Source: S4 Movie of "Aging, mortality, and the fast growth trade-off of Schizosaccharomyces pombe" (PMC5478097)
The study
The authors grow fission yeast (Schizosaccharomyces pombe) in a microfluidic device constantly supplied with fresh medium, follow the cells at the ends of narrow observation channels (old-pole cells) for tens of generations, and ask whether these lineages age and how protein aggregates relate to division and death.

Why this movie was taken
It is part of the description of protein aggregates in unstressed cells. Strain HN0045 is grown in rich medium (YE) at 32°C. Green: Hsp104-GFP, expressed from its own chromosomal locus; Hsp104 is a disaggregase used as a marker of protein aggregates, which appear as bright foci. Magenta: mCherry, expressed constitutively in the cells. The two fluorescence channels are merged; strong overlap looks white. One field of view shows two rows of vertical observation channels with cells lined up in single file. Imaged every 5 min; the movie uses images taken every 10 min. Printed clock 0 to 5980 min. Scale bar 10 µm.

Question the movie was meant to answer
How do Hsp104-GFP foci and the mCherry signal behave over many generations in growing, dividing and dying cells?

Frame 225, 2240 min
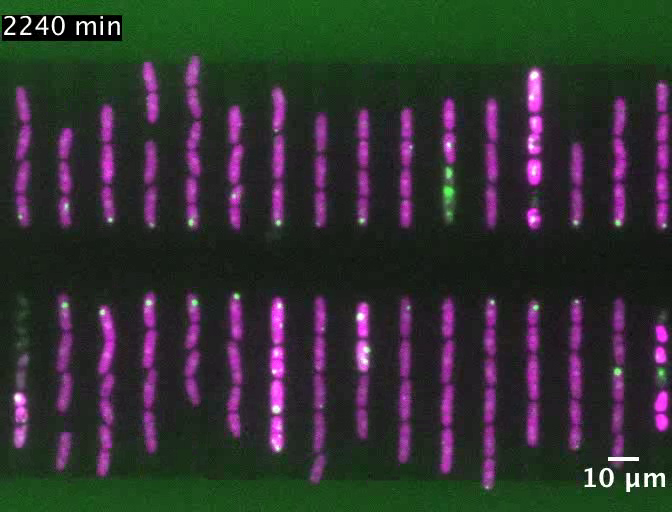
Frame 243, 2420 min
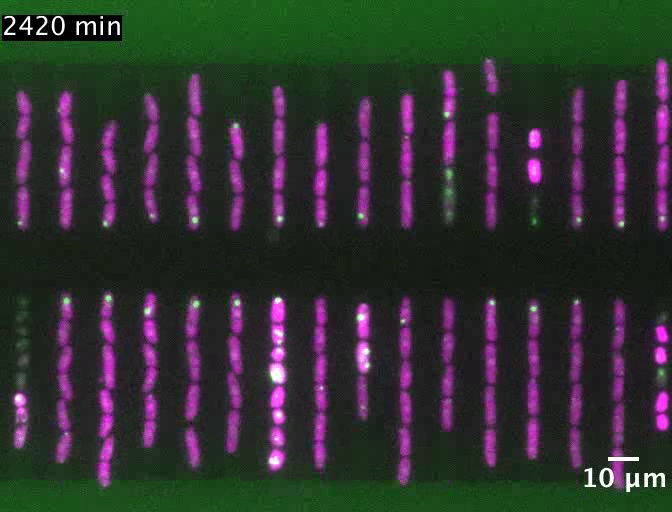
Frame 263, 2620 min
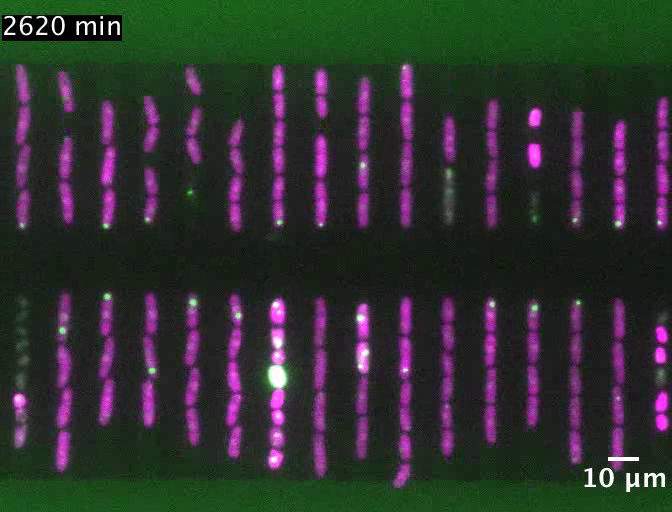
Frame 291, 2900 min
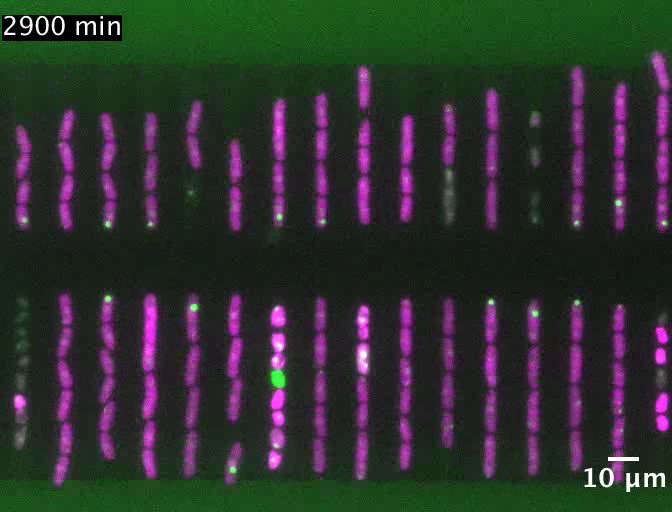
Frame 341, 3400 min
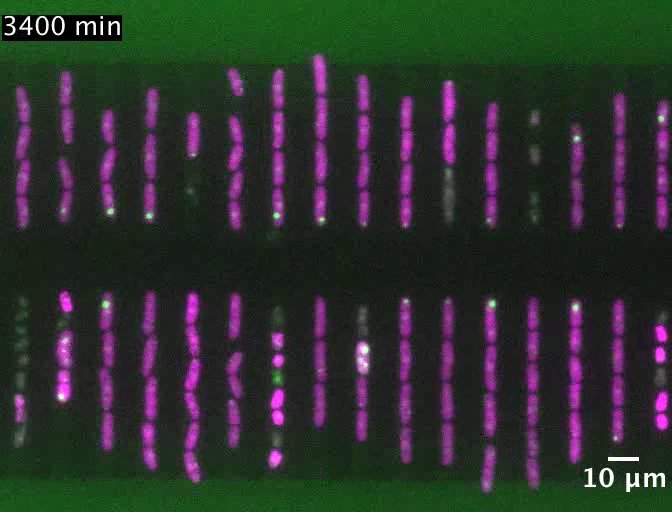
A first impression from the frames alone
Loss of a long-held aggregate from the old-pole cell is followed by raised mCherry or failure in several files. Seen: file 4 loses its focus, then its old-pole cell becomes very long and mCherry rises across the file near frames 291-308. File 5's focus travels out by about frame 325 and its cells look brighter around frames 325-342. File 2 loses its focus after about frame 257 and fails from about frame 324. File 7's focus passes to a relative before failure near frame 212. Counterexamples: files 3 and 6 clear foci without obvious trouble. Inference: a large deposit may act as a protective sink, so losing it could expose the cell to dispersed misfolded protein; alternatively an emerging growth or positioning defect both displaces the focus and raises mCherry. The notes tested presence of a focus, not recent loss of one.

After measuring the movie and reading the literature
Losing an aggregate: no clear harm, little power
In one fission-yeast movie, only 2 of 25 old-pole cells that shed a large, long-carried protein aggregate failed within about 13 hours (1.45 expected by chance) and the average cell kept its usual mCherry level and division time, although the few largest mCherry surges did fall near losses slightly more often than chance.

What could not be tested comes first: cause was not manipulated, dispersed misfolded protein was not measured, and the paper's full lineage data were out of reach. With 12 failures, one movie cannot exclude a several-fold effect.

An old-pole fission-yeast cell often keeps one aggregate for many generations, then hands it to its sister. The first reader saw trouble follow in several files and suggested a lost protective sink.

The single events exist. In file 4, about four divisions after the aggregate leaves, the pole cell reaches about 25 um and mCherry rises by half, then both recover. File 2 fails about 65 frames after its aggregate leaves, with normal-looking cells between. In file 7 failure comes soon, but the cell now holding the aggregate fails along with its cleared relatives, which a protective sink does not predict. In file 5, and in file 15 late in the movie, mCherry rises before the aggregate is actually handed over, so loss cannot be the cause there.

Counting gives little support. Of 25 large losses in 23 files, 2 were followed by failure within 80 frames, against 1.45 expected (ratio 1.38, interval 0.17-4.98). Over the 23 losses with full windows, mean mCherry and division interval match random times and aggregate-retaining cells; the two losses left out, in files 7 and 15, both rose, and including them moves the mean mCherry change only to +0.009. The same measure rises at 11 of 12 failures, so it detects trouble. In S5 Movie, 21 losses of a different aggregate show no rise.

Some results lean the other way. Of the 6 largest mCherry surges, 3 begin within 80 frames of a large loss, against 0.87 expected (p=0.038); the result runs from p=0.38 to 0.014 with the threshold, which was chosen after looking. Peak mCherry and longest cell exceed those in aggregate-free windows, uncorrected. Three of 9 unusually long cells follow losses (p=0.083).

I read this as mainly coincidence of random shedding, drifting mCherry and random clonal death, with a shared disturbance in a few files as the main alternative. The source paper scores generations since the last clean birth, so recent loss was largely covered: generation time is unchanged and the text calls the chance of starting to die equally high soon after clean birth, although its Fig 6J flags age 0 and looks slightly high. It does not separate large, long-held aggregates or follow mCherry after loss. That is all that is left as new, and this movie does not show an effect there.

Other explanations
1. An emerging growth or physiological disturbance raises mCherry and sometimes coincides with, or moves, the focus (about 15%). For: the mCherry rise precedes transfer in L5 and L15; L2 divides at 58 px as its focus leaves. Against: average length and interval are normal around losses; displacement by the disturbance was not tested.
2. Loss of a protective sink (about 5%). For: L4 and L2 change after loss; Fig 6J age 0 is flagged and looks slightly high. Against: 2 of 25 failures vs 1.45 expected; in L7 the cell holding the focus fails too; L5 and L15 rise before transfer; L4 recovers; diffuse misfolded protein was not measured.
3. Imaging artefact (about 2%). Against: row-normalised, and neighbouring files stay flat in L4 and L5; no duplicated frames. Saturation affects peak size only.

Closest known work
Nearest: PMC5478097 (opened; the source). Same lineages; random shedding, generation time and start of dying scored by aggregate amount and age since clean birth. Left as new: only the alignment to loss of a large, long-held focus, with no convincing effect.
PMC5597794 (opened, passages): same author's commentary; shedding random, death can start with or without a large aggregate.
PMC4061010 (opened, passages): after stress, aggregates fuse, one cell inherits them and a clean sister survives; opposite direction, and under stress; mentions possible cytoprotection by fusion.
PMC4635334 (opened, passages): budding-yeast deposit with better proteasome turnover, yet preventing it lengthens life; other organism.
PMC5332158 (opened, passages): fission-yeast lifespan; aggregates only as background in what I read.
PMC10169802 (abstract in search only): removing huntingtin inclusions from budding-yeast mothers protects.

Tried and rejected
First upper-row kymograph was misregistered (redone). First mCherry statistics contained undefined values (redone). State-based hazard table counted foci that appear during dying as 'bearing' or 'lost' (U4, L8), and was replaced by exposure after the 25 large losses. My earlier statement that 25 losses lay in 24 files was wrong: 23. My earlier averages left out L7 and the late L15 loss without saying so; now included. Smaller losses added (>=70): surges above 1.28, 4 of 6 vs 1.65, p=0.051; above 1.20, 6 of 28 vs 6.14, p=0.59; long cells 3 of 9, p=0.20.

